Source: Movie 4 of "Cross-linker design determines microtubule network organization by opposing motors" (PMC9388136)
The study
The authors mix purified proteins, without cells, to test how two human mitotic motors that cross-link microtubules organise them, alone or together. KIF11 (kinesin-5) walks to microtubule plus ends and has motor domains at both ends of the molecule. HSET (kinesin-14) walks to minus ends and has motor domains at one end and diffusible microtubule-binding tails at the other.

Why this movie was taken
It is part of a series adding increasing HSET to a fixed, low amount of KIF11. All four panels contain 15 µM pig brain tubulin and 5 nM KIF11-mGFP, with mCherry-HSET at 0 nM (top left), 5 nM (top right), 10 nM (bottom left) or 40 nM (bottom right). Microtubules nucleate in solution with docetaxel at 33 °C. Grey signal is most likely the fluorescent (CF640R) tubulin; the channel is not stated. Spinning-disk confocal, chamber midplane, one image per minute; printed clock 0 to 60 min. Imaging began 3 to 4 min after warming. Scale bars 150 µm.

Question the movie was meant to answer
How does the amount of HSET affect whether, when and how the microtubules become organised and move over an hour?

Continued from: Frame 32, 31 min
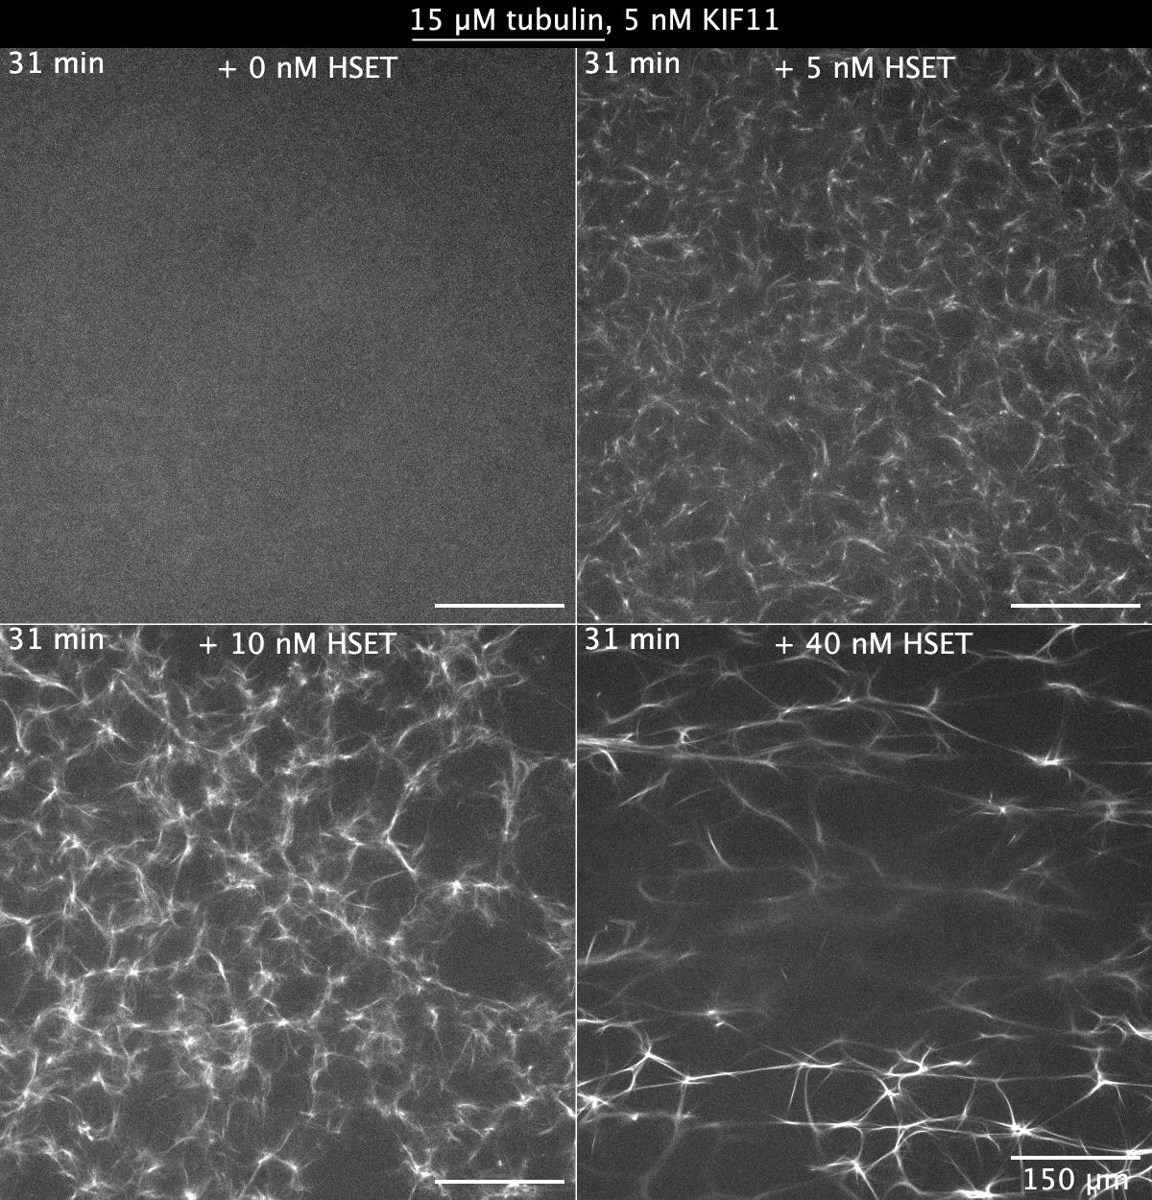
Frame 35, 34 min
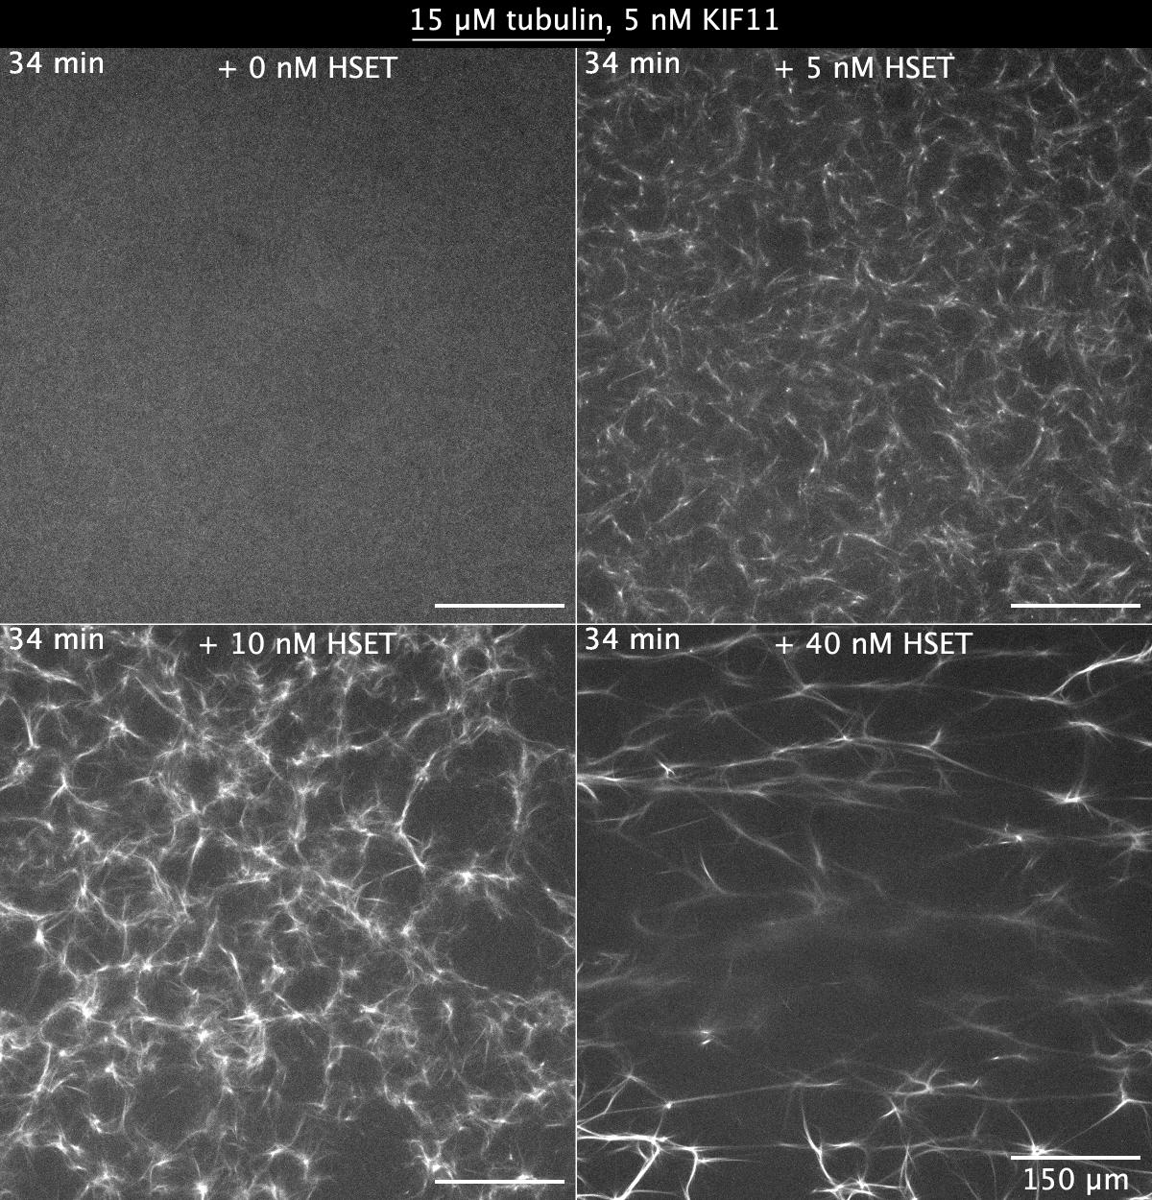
At 40 nM HSET, the microtubule network is extending almost uniformly along its length, as expected if many sliding units in series each contribute a little. Junctions about 470 µm apart in the dense network separate by roughly 45 µm in 3 min, about 3.1% per minute and slightly less than in the previous interval, and similarly spaced junctions across the void separate in near proportion. Displacement grows with distance from the middle in both directions, which rules out simple drift for this component, although a stretching flow could look alike.

The two sides still approach, but only by about 20 µm over 450 µm. Proportionally, in-plane compression is thus about half the extension, and the dense network itself does not narrow, so sideways squeezing alone seems insufficient; active antiparallel sliding, pulling from outside the field or contraction in depth probably contributes. Bundles stay straight and continuous, so cross-links must slip or reform as they lengthen.

At 10 nM, nodes brighten, consistent with local coarsening, while the whole network drifts about 17 µm with its meshes intact. The 5 nM mesh and KIF11-only sample remain essentially unchanged.

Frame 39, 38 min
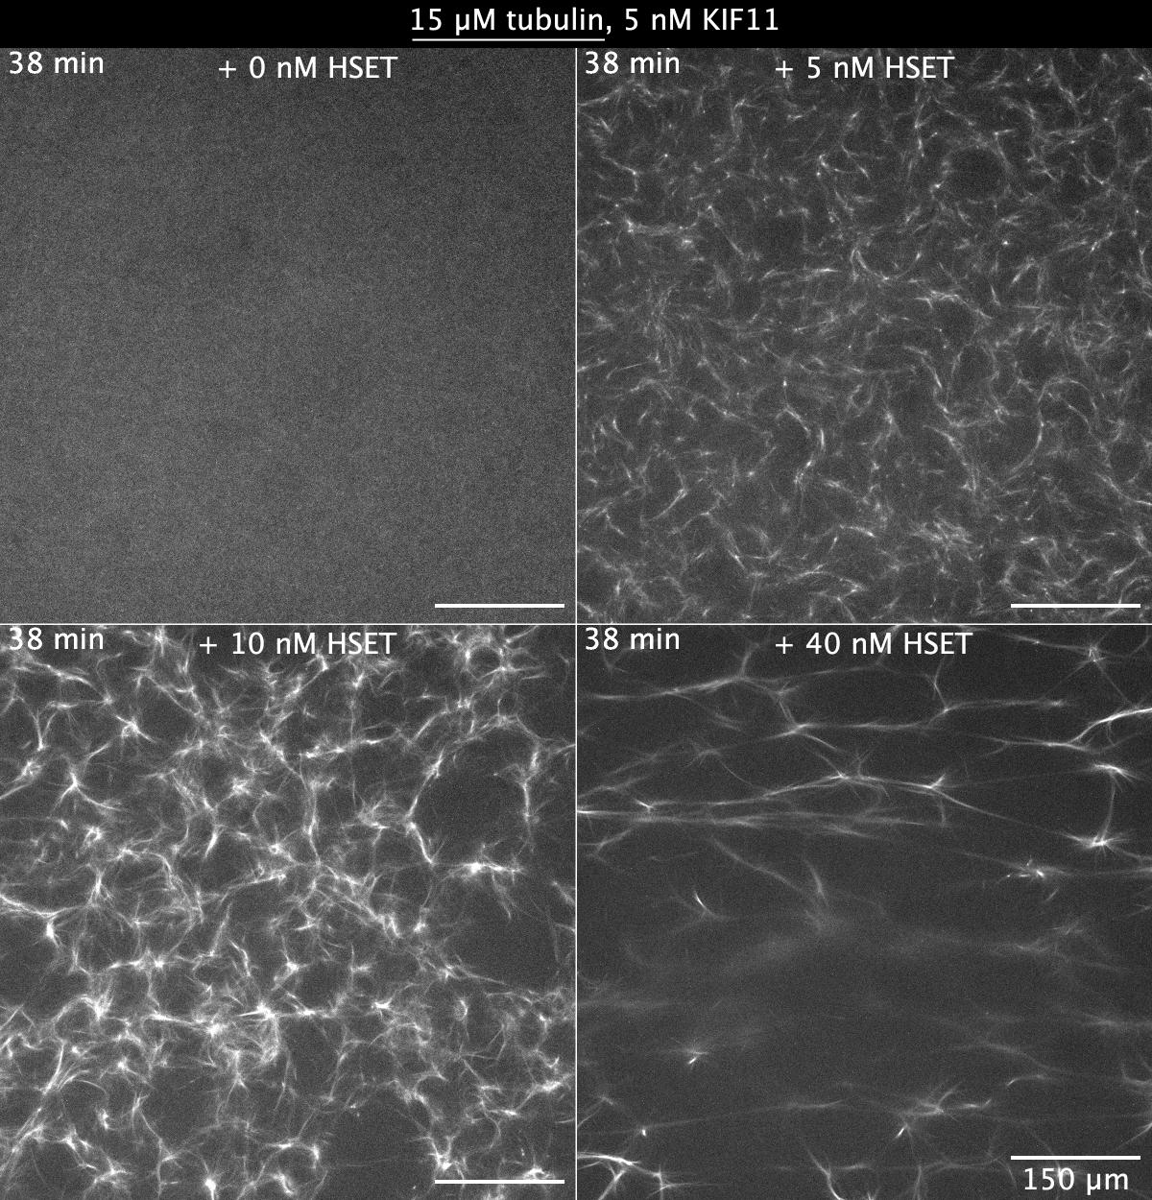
At 40 nM HSET, the microtubule network keeps extending, but more slowly. Junctions about 470 µm apart beyond the void separate by nearly 50 µm in 4 min, and dense-network junctions separate in similar proportion, roughly 2.5% per minute against about 3% before. As bundles stretch, antiparallel overlaps probably shorten or sort by polarity, leaving motors less to slide; rising drag, ATP depletion or a weakening flow could also contribute.

Compression remains about half the extension: the two sides approach by some 20 µm over 400 µm. Both also travel the same way, about 45 µm beyond the void and 25 µm in the dense network, so much of this motion is shared drift, flow or pulling from outside the field. Junctions stay compact and linked, so cross-links still hold as bundles slide.

At 10 nM, the network stays connected and drifts about 15 µm as one body, all in one direction and with spacings changing by under 1%, so its nodes show no sign of tension or coordinated extension. At 5 nM, bundles lengthen and line up with their neighbours slightly more, a slow local ordering without large-scale strain. The KIF11-only sample is unchanged.

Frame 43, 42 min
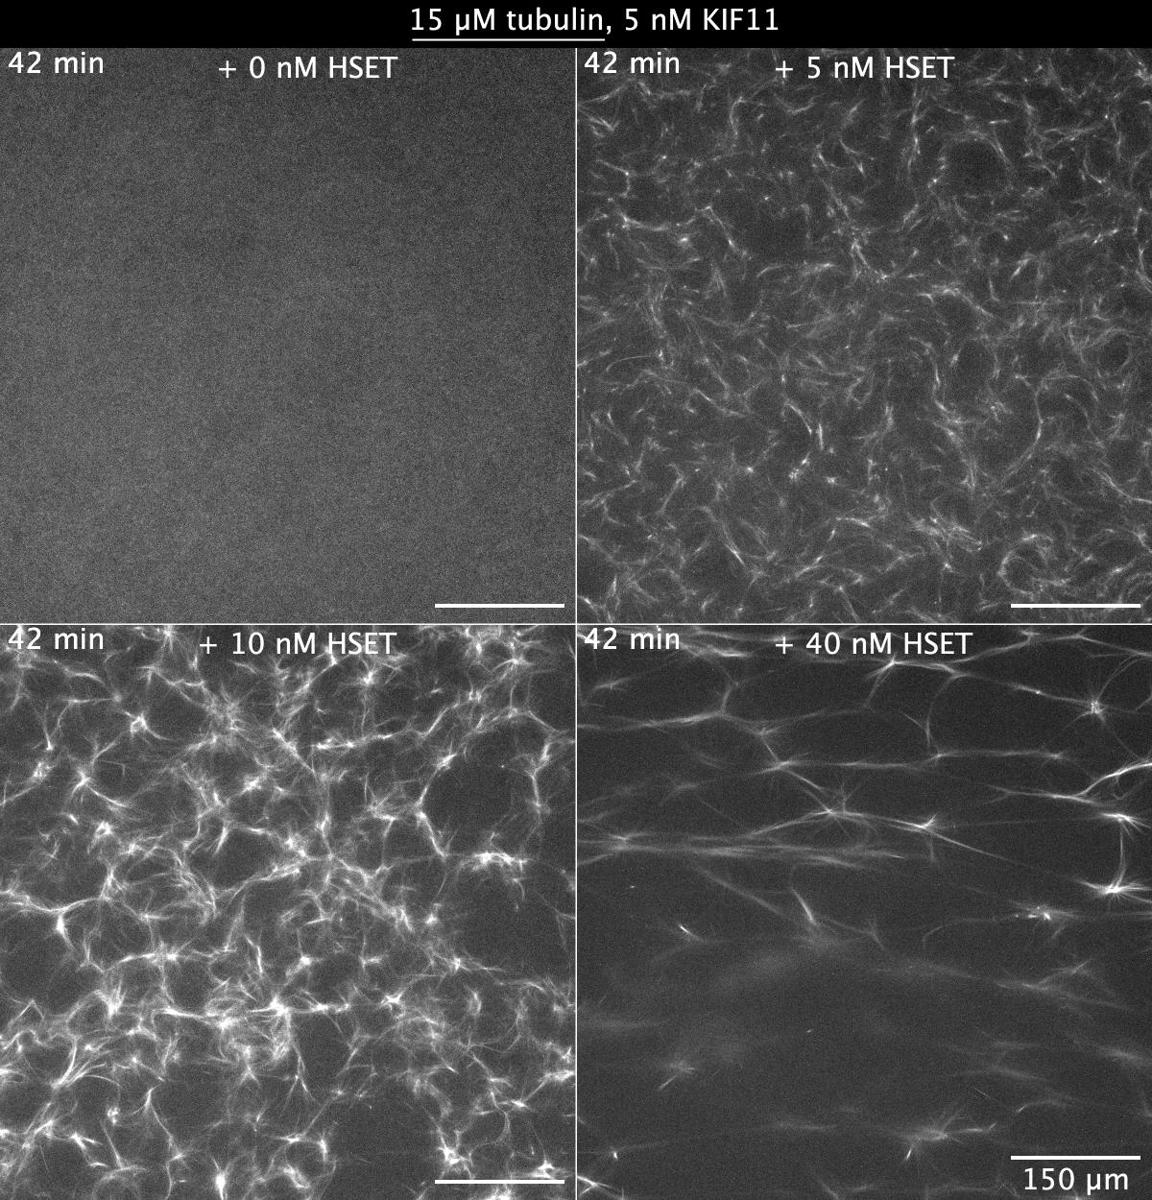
At 40 nM HSET, the microtubule network is still extending, but it slows further and no longer stretches evenly. Junctions about 540 µm apart beyond the void separate by roughly 40 µm in 4 min, near 2% per minute. One closely linked pair lengthens its spacing by only about 5%, whereas the thin, straight bundle leading from it lengthens by about 13%. Stretch probably concentrates where antiparallel overlaps can still slide, while sorted or heavily cross-linked segments move almost rigidly. Asters at the fastest-moving end sharpen, with radiating arms, consistent with end-gathering or with coming into focus.

Fresh junctions enter the field beyond the void as dense-network bundles leave opposite. Both sides travel the same way, 40–60 µm and about 25–30 µm respectively, so most of this motion is shared translation, and compression is slightly weaker than before.

At 10 nM, the network drifts about 15 µm as one body while its meshes persist and its nodes sharpen a little. At 5 nM, bundles continue to lengthen and align slowly with their neighbours, so order still grows there without contraction. The KIF11-only sample is unchanged.

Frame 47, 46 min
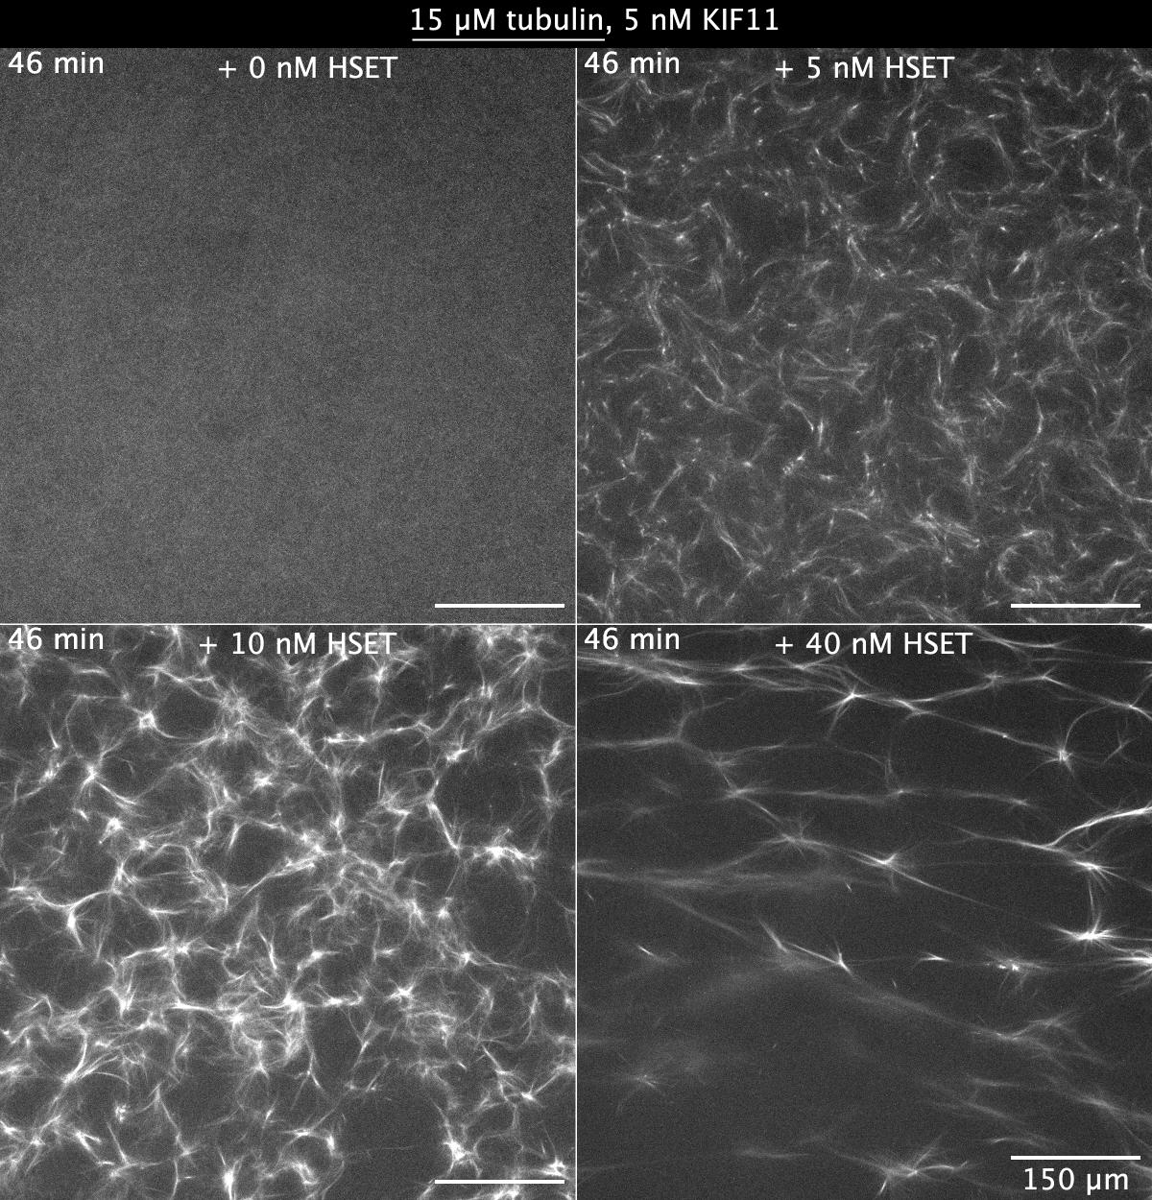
At 40 nM HSET, active remodelling of the microtubule network is fading, and shared transport now dominates. Junctions on both sides travel together by roughly 45–65 µm in 4 min. Those near one end of the extension axis also move further sideways, so the whole bundle array tilts. This graded shear fits uneven pulling from outside the field or a flow, neither of which needs local sliding.

Beneath it, extension along the bundles continues at about 1% per minute, while compression across the void is hardly measurable. Closely linked junctions separate by at most about 5%, whereas the thin bundle leading from them lengthens by 8–9%. A slack, curved bundle beside the void straightens between two junctions, suggesting tension still passes through the links, though refocusing may contribute. Sorted overlaps or ATP depletion could explain the decline.

At 10 nM, meshes persist and nodes drift together by 12–17 µm. At 5 nM, curved bundles are still lengthening and aligning slowly with their neighbours. The KIF11-only sample is unchanged.

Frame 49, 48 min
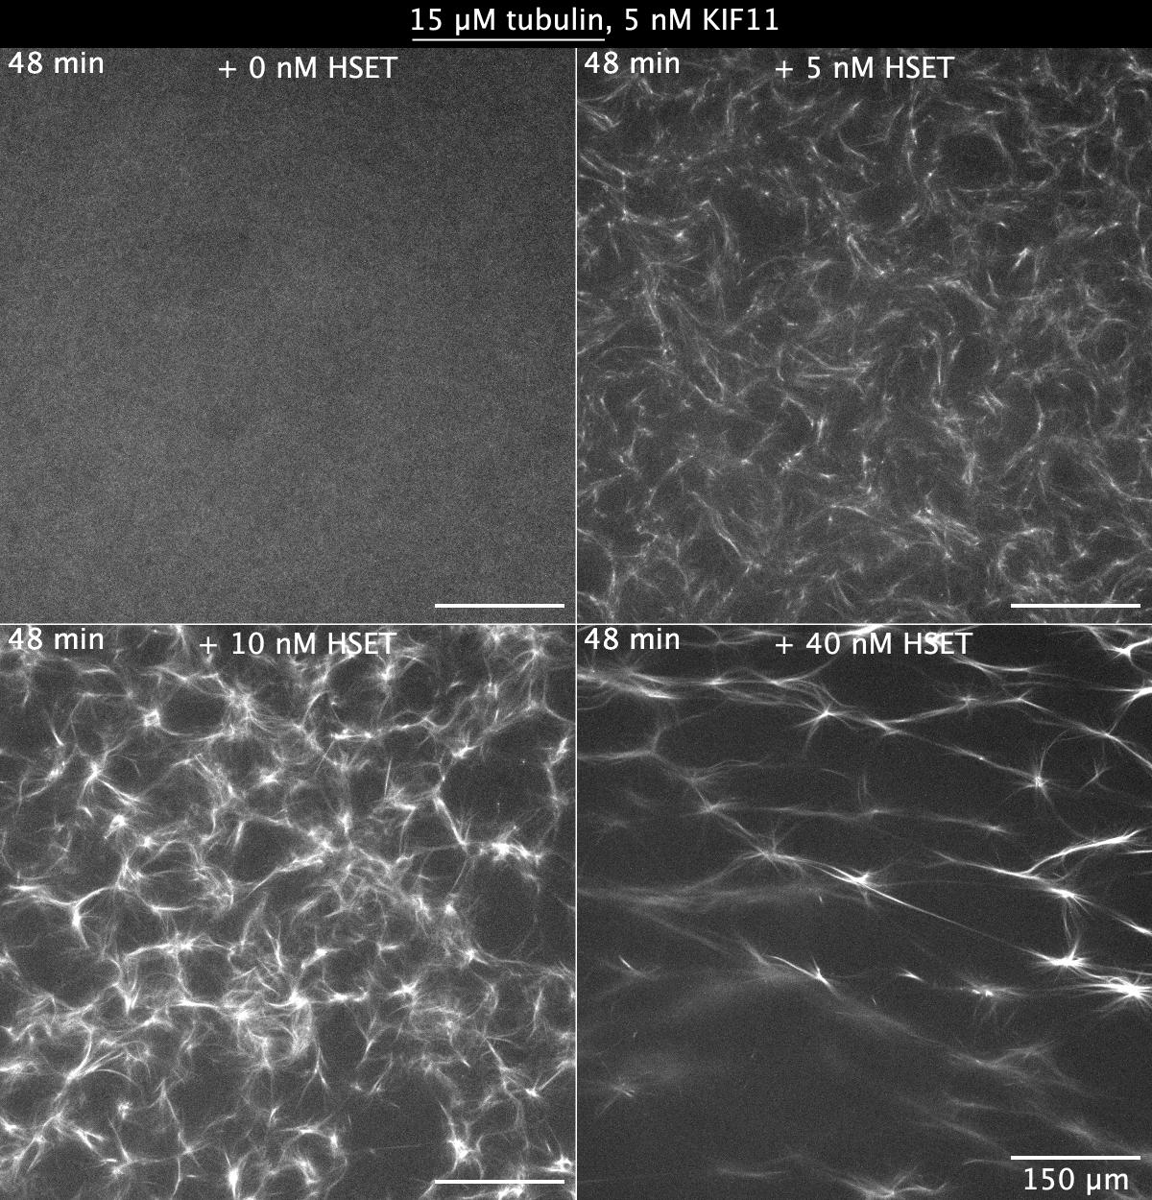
At 40 nM HSET, transport of the linked microtubule network is speeding up while its extension slows further, to about 0.7% per minute along the bundles. Most junctions on both sides of the void travel the same way by about 30–40 µm in 2 min, compared with 45–65 µm over the previous 4 min. This could mean motors outside the field are still pulling on the network, or that flow has strengthened. Either would argue against rising drag or a fading flow as the cause of the slower extension, whereas polarity sorting or local ATP loss remains possible.

Sideways motion again grows along the extension axis, so the array tilts further, and bundle rows draw together only slightly, by about 1%. The thin bundle between asters lengthens by only about 2% and looks brighter and sharper, from tighter alignment under tension or better focus, while its closely linked neighbours separate by less than 1%. Bright new junctions enter behind the moving array.

At 10 nM, nodes shift together by about 7 µm and the meshes hold. The 5 nM sample changes too little in 2 min to judge, and KIF11 alone remains featureless.

